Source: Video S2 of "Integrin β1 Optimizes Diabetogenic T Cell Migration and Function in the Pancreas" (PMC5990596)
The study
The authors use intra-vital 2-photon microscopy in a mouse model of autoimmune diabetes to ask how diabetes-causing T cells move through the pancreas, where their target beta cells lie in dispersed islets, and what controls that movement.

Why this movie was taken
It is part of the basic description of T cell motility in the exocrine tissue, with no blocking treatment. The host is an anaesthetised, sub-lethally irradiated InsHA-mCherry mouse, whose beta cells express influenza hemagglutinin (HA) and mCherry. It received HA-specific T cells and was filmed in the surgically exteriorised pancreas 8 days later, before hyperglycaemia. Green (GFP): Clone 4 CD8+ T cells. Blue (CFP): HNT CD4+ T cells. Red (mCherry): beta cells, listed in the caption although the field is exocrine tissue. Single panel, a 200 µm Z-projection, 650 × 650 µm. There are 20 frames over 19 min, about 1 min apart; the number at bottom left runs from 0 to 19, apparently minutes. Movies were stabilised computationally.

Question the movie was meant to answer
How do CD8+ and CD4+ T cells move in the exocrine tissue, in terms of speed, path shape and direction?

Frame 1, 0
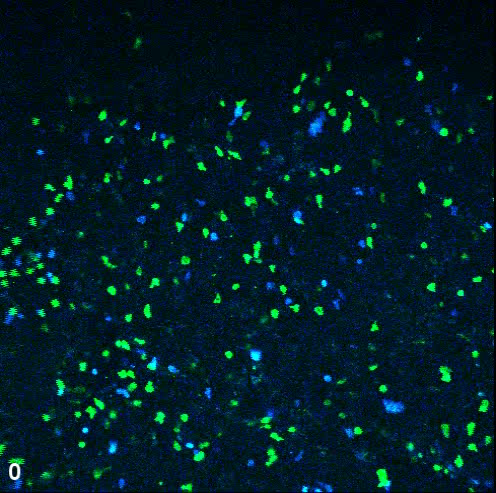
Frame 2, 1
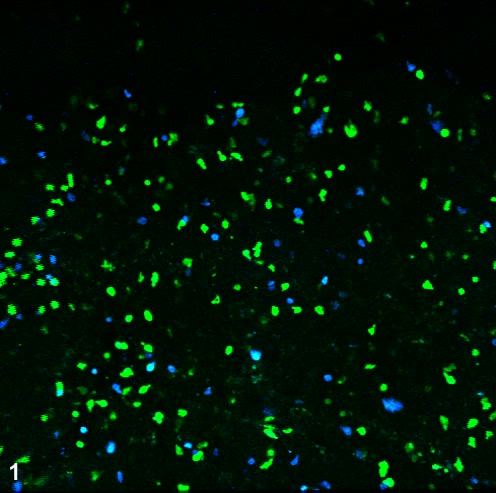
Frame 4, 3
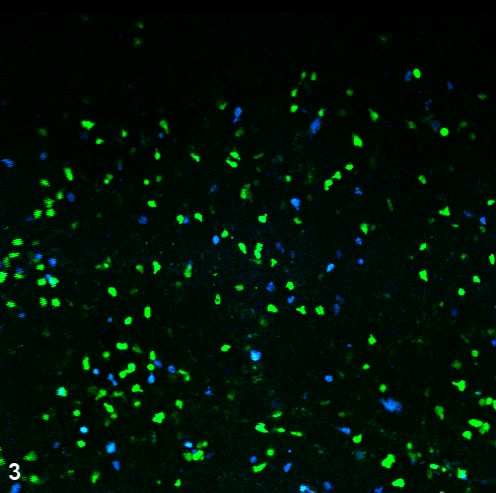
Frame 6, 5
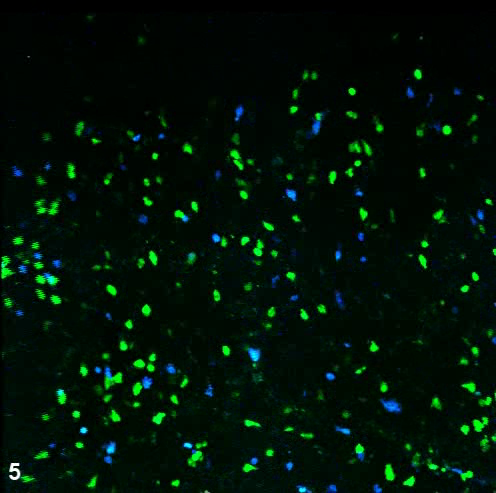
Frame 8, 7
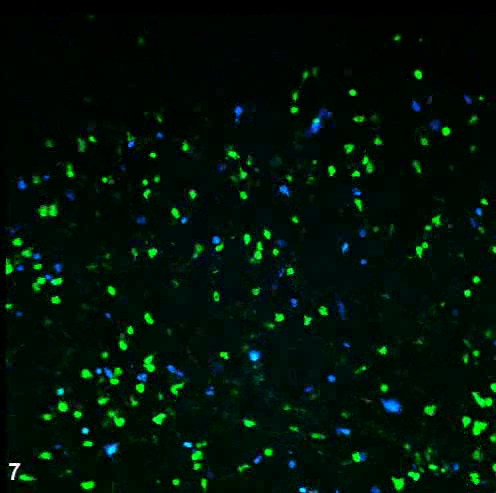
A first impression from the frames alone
A CD4+ cell closes steadily on a stationary CFP-bearing cell, docks, and stays for the rest of the movie. Seen: at clock 0 an elongated CFP-bearing cell lies roughly 45-50 µm from a small, almost fixed CFP-bearing cell. The gap shrinks in every frame to about 12 µm by clock 5. The two then keep nearly the same position as a side-by-side doublet to clock 19, about 14 min, while CD8+ cells move around them. Established: CD4+ T cells slow or stop when engaging antigen on MHC class II, and homotypic T cell clusters can form on one presenting cell. Inference: the cell probably changed from running to arrest on reaching a local site, such as an unlabelled presenting cell or a phagocyte holding CFP. The notes describe mainly CD8+-CD4+ contacts and miss this run-to-stop switch. A chance stop or confinement at the end of a gap is also possible.

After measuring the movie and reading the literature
A helper T cell runs, then stops
In the pancreas of a mouse developing diabetes, one helper T cell runs almost straight to a slow neighbour and stays beside it for about 11 minutes, but 4 of the 5 run-then-stop events found in the same film happened without such a close neighbour, so the neighbour is not shown to be the reason for stopping.

Helper T cells attacking the pancreas alternate between running and stopping. The first reader picked one CFP-labelled cell that runs to another and stays. For this one pair, the run is real: in four minutes the centre travels about 32 µm almost straight, and the gap falls from 46 to 15 µm, visible by eye. It then stops.

The test that matters most came out against the suggested meaning. A search that recovers this pair finds five run-then-stop events among 21 running CFP tracks in the movie, and only this one has a CFP neighbour within 15 µm (settings vary the count from 4 to 6). Two of the other four were checked by eye. In the untreated or control panels of other movies there are 0 of 4; in treated panels 1 of 6. A random point in this crowded corner lies within 14 µm of CFP 13% of the time. One close case in five is therefore not beyond chance. Of three meetings followed by eye, two dissolve in about three minutes.

The description also needs narrowing. Two bodies are resolved side by side for about 11-12 min, not 14; later there is one merged mass, larger in the last two frames, with a third faint CFP cell nearby. The gap does not hold steady but narrows from 14 to 8 µm, and the 'fixed' neighbour probably moves toward the newcomer, although tissue drift is uneven. The signal changes every frame, so this is not a frozen compression block.

What is seen is a run, a stop and proximity in projection. Contact in depth, a presenting cell and antigen recognition are untested and cannot be tested in a 200 µm projection without those labels. I still favour arrest at an unlabelled presenting cell, at about 45%, because the authors' companion paper in this model reports MHC class II-dependent CD4+ arrest in exocrine tissue, with most such cells against macrophages or dendritic cells. An ordinary pause fits almost as well, at about 35%; the source itself describes runs with pauses, and its Figure 2F finds no significant speed difference between CD4+ and CD8+ cells.

The source plots this movie in Figures 1E and 2C as whole-field tracks and vectors without marking the pair. What remains new is a single example of a known behaviour. Measuring dwell times of all CD4+ meetings in the 3D stacks, with and without MHC class II blockade, would settle the cause.

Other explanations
1. Ordinary pause of a Lévy-like walk, or confinement, with chance proximity: about 35%. For: the source describes runs with pauses; 4 of 5 main-movie stops lack a close CFP neighbour; a random point in the lower-left group has a CFP peak within 14 µm 13% of the time, whole field 9%; GFP cells have CFP within 13 µm in 8% (the 24-30% in a check is inflated because CFP cells also show in green). One close case in five stops is thus not beyond chance. Against: the gap keeps narrowing for 10 min.
2. Overlap at different depths: about 10%. For: 200 µm projection. Against: both stay together about 11 min.
3. CD8+ contact causes the stop: about 5%. For: GFP cells touch the mover's tail in frames 6-10, as it halts. Against: they leave by frames 11-13 and it stays.
4. CD4-CD4 adhesion, or a CFP-holding phagocyte as the target: about 5%. For: the partner appears to shift toward the mover. Against: of 3 runner-to-slow-CFP meetings followed by eye, 1 lasts; one cell merges with the larger CFP body near (110,448) in frames 7-9 and leaves from frame 10, another meets the cell near (275,443) in frames 17-19 and is away at frame 20.

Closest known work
PMC5778106 (opened in passages), same group and model: CD4+ arrest in exocrine pancreas, MHC class II dependent, most HNT cells against macrophages or dendritic cells, about 27% of HNT cells in CD4/CD8/APC contacts in fixed tissue. Same: CD4+ arrest in inflamed exocrine pancreas. Left as new: only one followed run-to-stop example beside a CFP cell; the passages I read give averages and do not follow one such event. PMC5990596 (opened): runs and pauses in this very movie's analysis. Seen only as search openings, not opened: PMC4866325 (CD4+ clusters with APCs in skin), PMC6682365 (CD4+ contacts with dendritic cells), PMC4459086 (low motility after TCR signalling), PMC6365440 (CD11c+ cells and T cell entry to islets).

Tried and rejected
Partner-specific stopping: not supported, 4 of 5 main-movie stops lack a close CFP cell and 2 of 3 followed meetings dissolve. Only two of the four partner-free stops were checked by eye: (182,205) is a short hop then a stop; (275,443) stops and is later approached by another cell. The other two begin at frame 4 and may include linking errors. First automatic search missed the known pair and was replaced by; count depends on settings (main 4-6 stops, 20-24 runners). The automatic meeting list missed the lower pass-through. Frozen-block artefact: rejected. Uniform drift correction: rejected, drift differs across the field. First script crashed.

